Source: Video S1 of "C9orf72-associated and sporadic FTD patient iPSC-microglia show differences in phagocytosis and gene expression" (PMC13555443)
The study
The authors make microglia-like cells (iMG) from induced pluripotent stem cells of healthy donors and of patients with behavioural variant frontotemporal dementia, either sporadic or carrying the C9orf72 repeat expansion, and compare their pathology, cell functions and gene expression.

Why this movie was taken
It is one of 16 phagocytosis assay movies, covering several donor lines with or without 24 h serum starvation beforehand. If it is Video S1, the cells are healthy control line Con_1 without prior starvation. iMG in a 96-well plate are given zymosan-coupled pHrodo particles (62.5 µg/ml) in serum-free medium. Single panel: brightfield (grey) overlaid with the particles' pH-sensitive fluorescence (red/orange), which reports particles in acidic surroundings. IncuCyte S3, 20x objective, one image every 30 min; printed clock 0 to 7 h. Scale bar 200 µm; field 0.53 x 0.40 mm.

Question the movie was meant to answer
Do the cells take up the particles, over what time, and does their appearance or behaviour change?

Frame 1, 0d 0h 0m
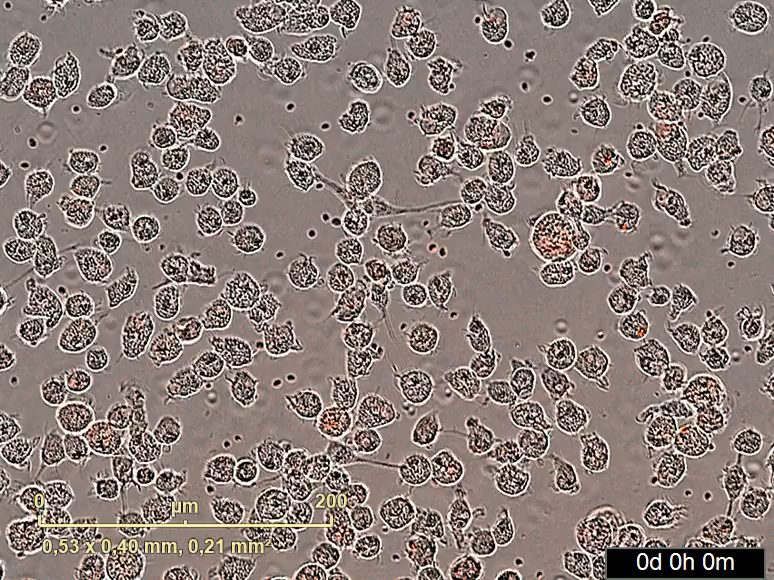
These microglia-like cells are professional phagocytes, and the assay asks how quickly they can capture and acidify a fungal meal. Zymosan is yeast cell wall, rich in β-glucan and mannan. In macrophages and microglia, receptors such as Dectin-1, TLR2 and complement receptor 3 bind it and drive actin to wrap the membrane around the particle. The sealed phagosome then fuses with endosomes and lysosomes while the V-ATPase pumps in protons, and pHrodo brightens as the pH falls. The signal therefore reports uptake plus acidification, and a particle that is merely bound, or newly engulfed, stays dim.

At the first scan the cells are mostly at the start of this sequence. Most are rounded and granular, about 20 µm across, with short spiky protrusions; a few extend long, thin processes, and many touch neighbours. Small dark bodies between them, some out of focus as if still settling, are probably free zymosan, nearly all non-fluorescent as expected at neutral pH. A few cells already hold compact bright spots, perhaps particles acidified before this scan. The weaker, diffuse signal in others, including one cell about 35 µm wide, could instead be autofluorescence from lysosomal material, so it sets a baseline rather than proving uptake.

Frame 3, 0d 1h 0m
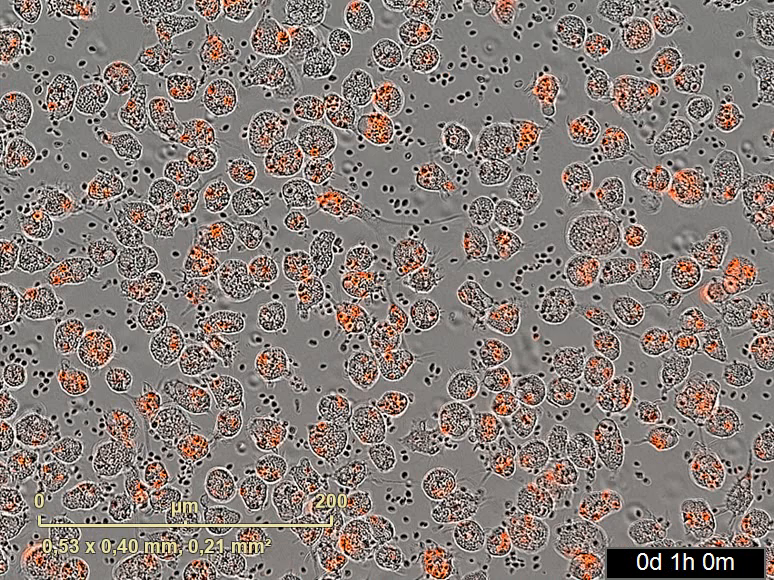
Within an hour, phagocytosis has gone from a few cells to most of the population. Zymosan settled among the cells in large numbers by 30 min, when about half the cells showed any pHrodo spot and most of those held only a little; by 1 h roughly 70–80% contain them, often several. The early delay therefore probably reflects particles sinking to the cells as well as engulfment, since macrophage phagosomes generally acidify within minutes. Free particles, even those lying beside cells, remain almost all dark, which places the acidification inside the cells.

The bright compartments are often clustered on one side of a cell, perhaps because dynein carries maturing phagosomes toward the lysosome-rich region near the nucleus. Uptake is uneven: some cells are still dark despite nearby prey. The very large cell stays weakly and diffusely lit while its neighbours brighten, which favours autofluorescence there. Many cells look smoother and less spiky than at the start, possibly from membrane remodelling during uptake, though focus could contribute. Display scaling seems to have changed, so brightness comparisons are only approximate.

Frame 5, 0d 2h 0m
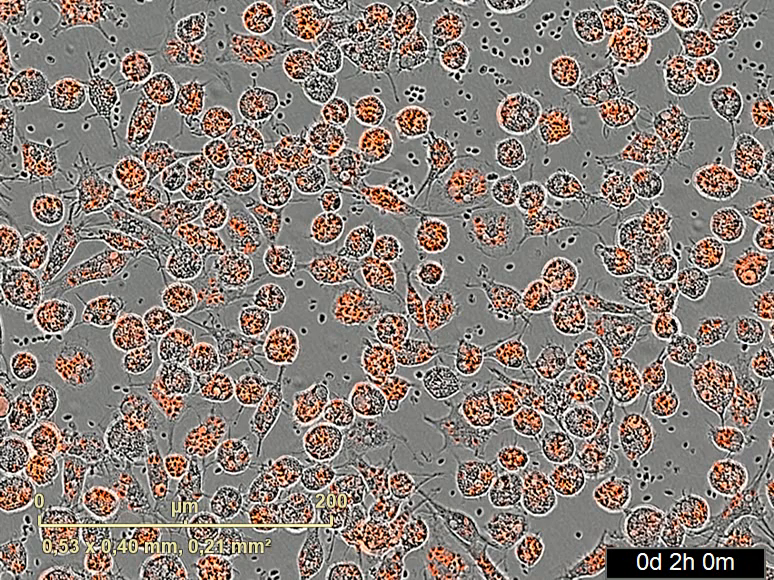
The iMG are now clearing their surroundings and, at the same time, starting to spread. Free zymosan thins markedly over this hour, remaining mainly as clusters in cell-free gaps, while nearly every cell holds many pHrodo-positive compartments. Loss of free prey alongside gain of acidified cargo supports real uptake, although sharper focus and display scaling make brightness unreliable. Signal now fills much of many cell bodies, so the earlier one-sided clusters may have marked recent entry sites rather than dynein-driven gathering.

Spiky protrusions are obvious again by 1.5 h, so the smoothing noted at 1 h was transient or a focus effect. By 2 h a minority of cells have elongated, grown thin processes or flattened into broad, particle-poor lamellae around a cargo-filled centre. Actin polymerisation and integrin adhesion probably drive this, perhaps through Dectin-1–Syk–Rac signalling; recovery from the medium change could also contribute. Many well-fed cells remain round, so cargo alone does not determine shape.

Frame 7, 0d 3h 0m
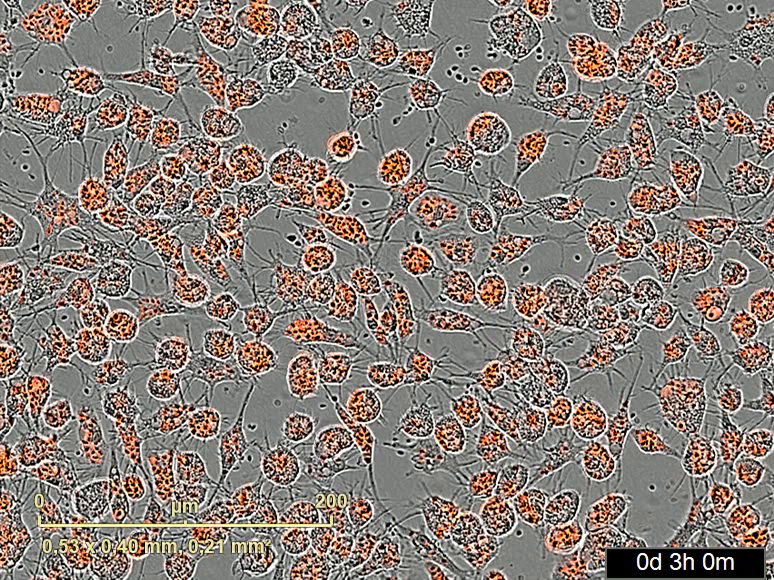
The iMG are running down their prey, so the response is shifting from bulk uptake toward processing cargo and searching. Most of the free zymosan left at 2 h has gone by 3 h. A cluster beside a process-bearing cell shrinks and breaks up as that cell moves through the space; an isolated particle is left in the gap and several dark ones lie against the rim of a bright, round neighbour. The pHrodo-lit area still rises, by about a quarter, up to 2.5 h, then shows no further gain by 3 h, although focus differs between scans. Dwindling supply could explain the levelling, but so could full phagosomes or a signal already near its display limit.

The shape change becomes widespread: many cells, including rounded ones, now bear long, thin processes that cross gaps and reach neighbours, and more bodies are tapered. Such processes usually contain actin, with microtubules in the longer ones; a few dark particles lie against them, so they may help capture prey. Spreading is reversible: one broadly flattened cell loses its thin margin and becomes compact by 3 h. Cells keep extending and moving while full, so heavy cargo has not immobilised them.

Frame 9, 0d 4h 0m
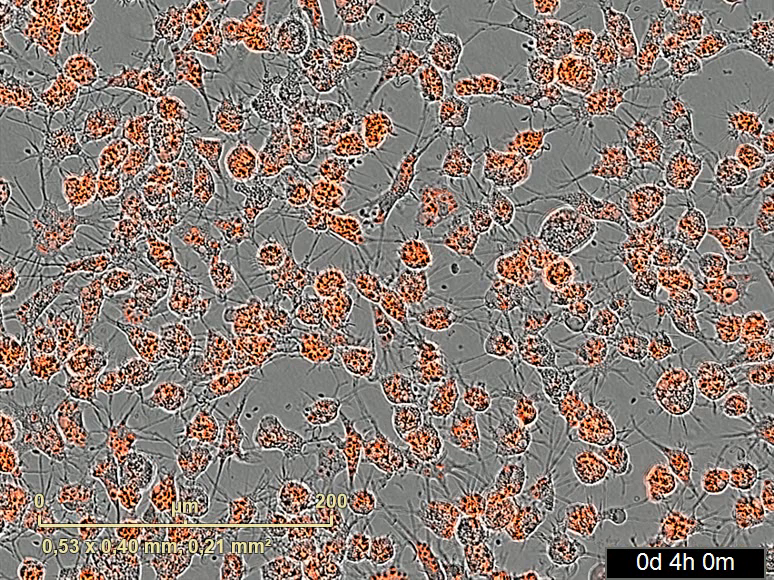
The iMG hold a full load of acidified zymosan and keep remodelling their surfaces. pHrodo signal stays high in most cells without a clear overall rise, while the few free particles left in gaps thin further. That fits uptake limited by prey supply, but does not exclude full phagosomes or a saturated display. Persistent signal means the compartments remain acidic; it cannot show how far the zymosan has been digested.

More cell bodies, round ones included, now carry straight, radiating processes, probably actin-rich and useful for adhesion or sampling. A large, angular cell holding acidified cargo, distinct from the very large, weakly lit one, becomes an oval fringed with them. The weakly lit cell is also oval by 4 h but smooth-edged. This is not one-way elongation: near the loaded large cell, a slender cell gives up its long process and compacts against a rounded neighbour, while a tapered cell shifts and comes to extend its main process in another direction. Such turnover suggests active searching or changing adhesion rather than stable ramification. Clear, rounded bulges appear beside a couple of cells, perhaps blebs from local membrane–cortex detachment, but there is no widespread lysis.

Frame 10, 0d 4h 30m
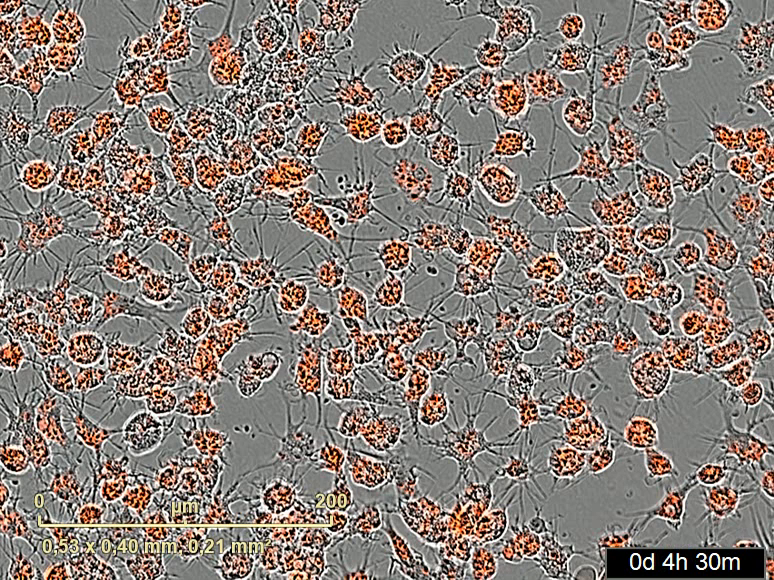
The iMG have entered a mobile, shape-shifting phase with their cargo retained. pHrodo-positive compartments still fill most cells without a clear rise, consistent with uptake having plateaued; dark particles persist beside a process-bearing cell, so contact does not guarantee engulfment.

Cells rearrange relative to neighbours, beyond a field offset that makes absolute speeds unreliable. A full, rounded cell moves roughly a cell diameter past its tapered partner, whose long process has disappeared while its narrow end now points toward the rounded cell. Full phagosomes therefore do not prevent movement, which probably draws on actomyosin contraction and adhesion turnover. Several small bodies carry long, radiating processes, while the slender cell beside the particles shortens and bears a spiky fan. The very large, weakly lit cell, a smooth oval at 4 h, now has flat sides and corners where neighbours crowd it. The loaded large cell that was a fringed oval keeps its fringe on its free side and draws into a corner against its neighbours. In both, outline probably reflects contact as well as the cell's own tension and protrusions. Clear bulges still affect only a few cells, without widespread lysis.

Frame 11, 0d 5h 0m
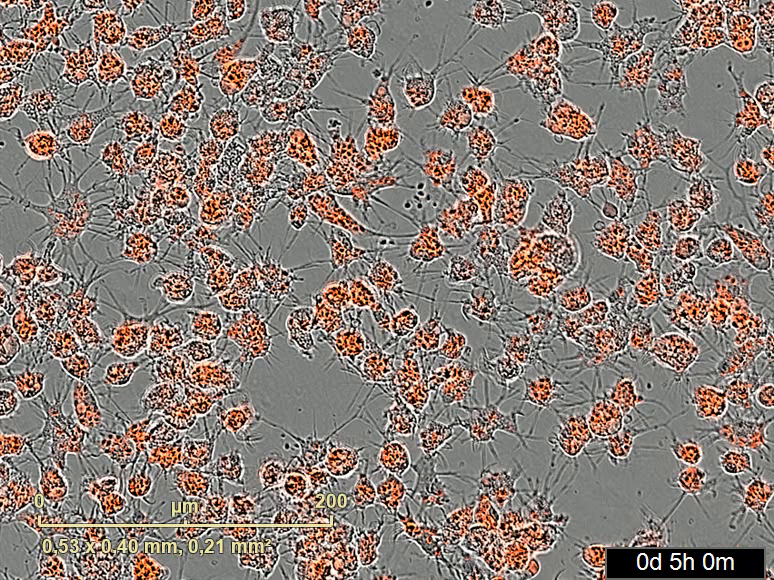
The iMG keep their acidified cargo and are regrouping, with cell–cell contacts changing faster than phagocytic load. pHrodo signal remains high without a clear rise, fitting a continued uptake plateau. About six dark particles now lie in open space among fine processes, farther from the slender cell that bordered them. If they are the same particles, contact did not lead to stable capture. That cell keeps its place beside its tapered neighbour while the particles end up about 35 µm away, so they were more likely carried off, perhaps by a process or passing cell, than left behind.

Neighbours rearrange substantially within 30 min. What is probably the same very large, weakly lit cell changes from angular to dome-shaped, with brightly loaded cells pressed along one side. This could reflect cortical tension and adhesion; overlap or engulfment of one cell by another cannot be distinguished here. Elsewhere, cells gather into tighter groups beside clearer gaps, while long processes still span these spaces. Actomyosin contraction and adhesion turnover probably drive this regrouping. A small, smooth body with radiating processes appears nearly cargo-free, perhaps a small cell or fragment, but there is still no widespread lysis.

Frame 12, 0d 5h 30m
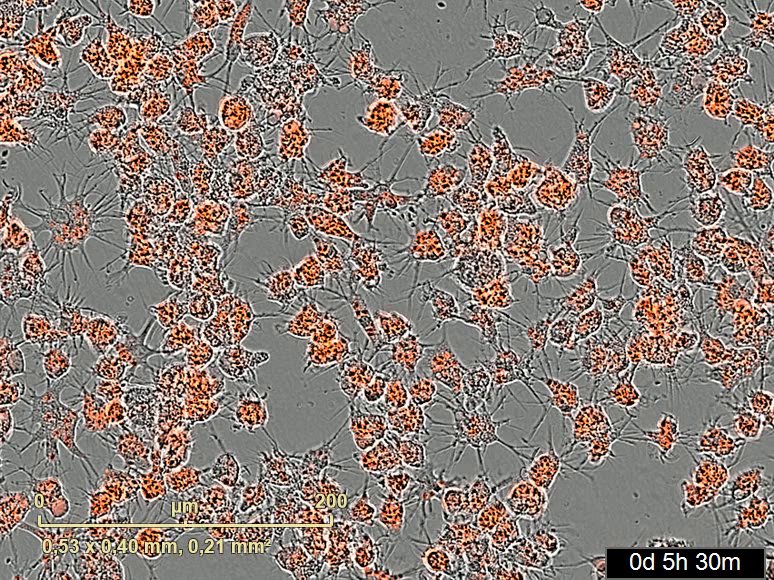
The iMG keep searching with full phagosomes, and renewed contact with leftover prey still brings no visible capture. The slender cell beside the stray zymosan has turned into a branched, angular cell whose processes reach toward the particles. Only three or four of the roughly six particles seen at 5 h stand out sharply; others are pale or lie among the processes, so partial capture cannot be told from overlap or focus. None has become fluorescent, so no acidification is shown.

The very large, weakly lit cell, if correctly followed, is again distinct from its loaded neighbours: one bright cell sits at each end where several had formed a crescent. That favours temporary contact or overlap at 5 h over engulfment. The match would need it to have moved about 45 µm relative to anchored cells in 30 min, so its identity is not certain. Nearby, an arc of cells breaks into a compact cluster and a narrow, elongated cell, while a broad cell with radiating processes stays anchored, so motility differs between cells. pHrodo signal stays high without a clear rise, still consistent with an uptake plateau.

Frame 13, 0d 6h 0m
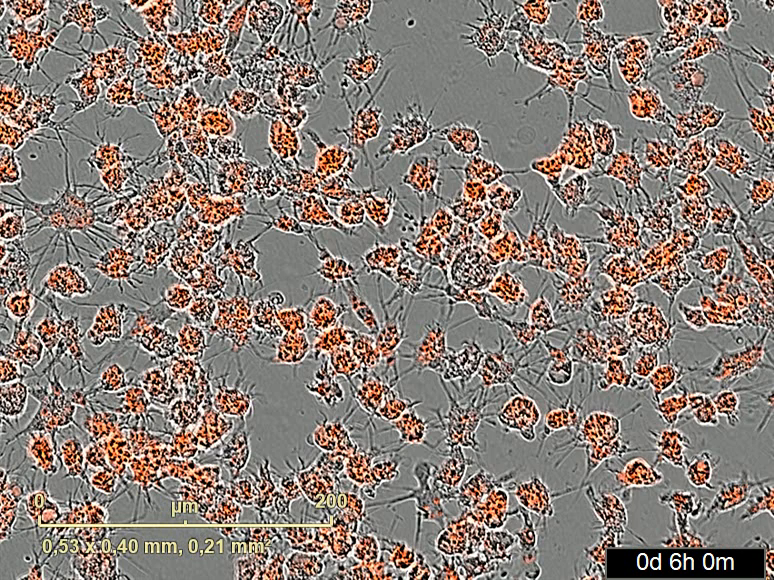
The iMG are breaking up and remaking their groups while keeping their acidified cargo. The dense, heavily loaded cluster of 5 h 30 min has opened into separable round and elongated bodies with gaps between them, so those cells were probably adhering or overlapping rather than fusing, though individuals cannot all be matched across 30 min. An elongated, loaded cell now lies in open space nearby. Actomyosin contraction and adhesion turnover probably drive this.

The broad anchored cell holds its place, but its evenly radiating processes have reorganised: its body narrows and longer processes extend toward neighbours and up through the adjoining gap. Staying anchored therefore does not mean being static; selective process retraction and extension could be redirecting its search.

One cell now bears a large, clear, rounded compartment with cargo pushed to one side, either a bleb or a swollen vacuole. Such profiles remain rare, without widespread lysis. pHrodo signal remains high without a clear rise, fitting continued plateau.

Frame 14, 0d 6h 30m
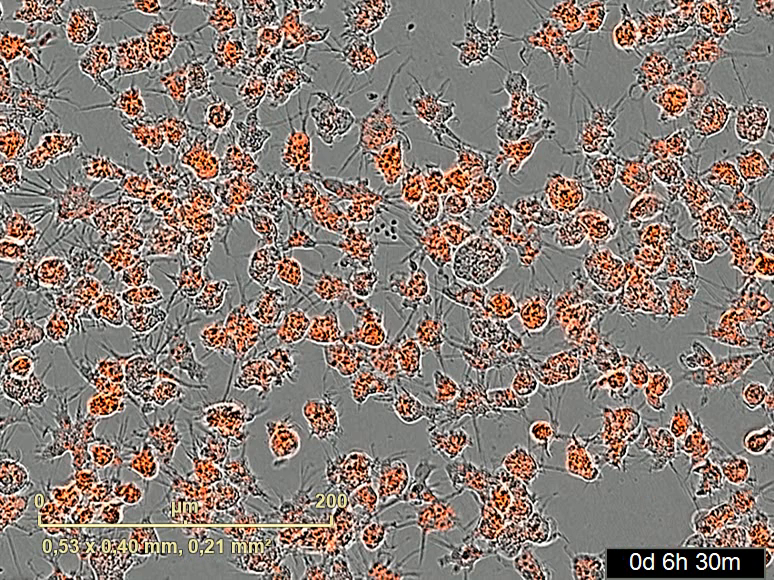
The iMG keep their acidified zymosan and keep trading neighbours, moving into space that was open 30 min ago. Loaded cells now occupy gaps beside and below the central very large cell, too many and too irregularly placed for a simple field offset. That cell, probably the one followed before, loosens from several bright neighbours and becomes a smooth, nearly circular body. This supports the idea that crowding helped shape its earlier outline. It still has little pHrodo signal despite hours among prey, so its size does not reflect a large acidified meal.

About six dark particles sit separately in a gap, close to process-bearing cells. They are as many as the stray zymosan group of 5 h, so if they are the same ones, repeated contact with processes has not led to capture. Local access or recognition may limit uptake there.

The anchored cell loses its long process across the gap but keeps a fan on its open side, so redirection is reversible. pHrodo signal shows no clear rise, and lysis is not widespread.

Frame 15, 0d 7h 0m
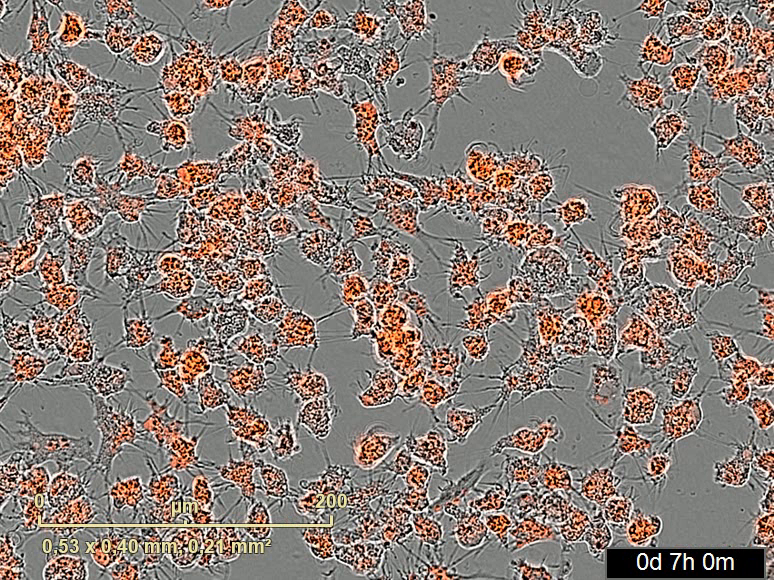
The iMG end the run still full of acidified zymosan and still motile. Their pHrodo signal remains high without a clear rise, so the uptake plateau holds. After allowing for a substantial field offset, cells scattered above the very large cell have withdrawn to its margins, opening a gap roughly 150 µm wide and 80 µm deep, while separate loaded cells gather into a dense column.

One bright cell, matched by its pale, spiky neighbour, has moved about 30 µm relative to it, toward the side where its thin processes pointed at 6 h 30 min. It now has a tapered opposite end with splayed strands reaching the cells behind, so some "processes" are probably retraction fibres left by migration rather than search structures.

A small group of stray particles, probably the same zymosan as before, is still uncaptured in the gap beside a chain of loaded cells. The particles look paler, probably from focus, but are not fluorescent. Full cells with reaching processes thus leave some nearby prey uneaten. The very large cell remains poor in pHrodo signal, but its smooth edge is fringed again. There is no widespread lysis.

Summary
IMG clear zymosan by binding it, wrapping it in actin-driven membrane and acidifying the sealed phagosome, which makes pHrodo bright; the receptors and proton pumps are known from other phagocytes [receptors and actin: PMC4502309], not seen here. At 0 h the cells were mostly round, with short spikes and few bright spots. Zymosan had settled among them by 30 min, when about half showed some acidified cargo; most did by 1 h and nearly all by 2 h. Free particles stayed dark and thinned until about 3.5 h, while pHrodo signal flattened earlier, from about 2.5 h. Prey supply may have limited uptake, but in a sibling recording the signal flattened near 2 h with many free particles left, so full phagosomes, local access or display saturation probably contribute.

Spreading and elongation began at 1.5–2 h, and long processes were widespread by 3 h. From 4 to 7 h the loaded cells extended and withdrew processes, moved, and broke and remade groups, while a small group of particles probably stayed uncaptured among their processes. They kept their acidified cargo without widespread lysis; digestion cannot be judged.

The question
The movie answers this partly. Uptake is convincing: dark particles between cells disappear while bright compartments accumulate within cell outlines (compare 1 h with 3 h). Roughly 70–80% of cells are positive by 1 h, over 90% by 2 h, and the apparent plateau begins near 2.5 h. The exact rate is unclear, because particles were still settling, images are 30 min apart and focus and display scaling change.

Appearance and behaviour clearly change: round cells at 0 h bear long processes at 3 h and 4 h 30 min, and regroup at 6 and 7 h. Whether uptake causes this is not shown, since there is no particle-free or uptake-blocked control here. One movie cannot compare donors or starvation.

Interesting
1. One very large cell, probably the same one throughout, stays poor in pHrodo among loaded neighbours (3, 4 h 30 min, 6 and 7 h), whereas a second large cell is well loaded (3–4 h 30 min), so size alone does not explain it. It could be a fused or senescent cell with weak recognition or acidification. The low signal is fairly certain; the cause is not, nor is the identity, since one match needs a move of about 45 µm in 30 min. Test with nuclear and Dectin-1 staining, plus zymosan carrying an additional pH-insensitive dye.

2. Processes grow, retract and reorganise in loaded cells. They may sample for prey, but about six stray particles, if the same, lie among them from 5 to 7 h without capture, and at 7 h some processes looked like retraction fibres. The turnover is clear; its function and trigger are not. Test with actin and membrane reporters imaged every few seconds to minutes, a second particle dose, inert beads, Syk inhibition and a medium-change control.

3. Loaded cells gather into dense groups beside widening gaps, notably at 7 h. This could reflect chemokine or purinergic signalling, or simply adhesion. Regrouping is clear, attraction is a guess. Test by registered tracking against a random-motility model, with conditioned medium and P2Y12 or chemokine-receptor blockade.

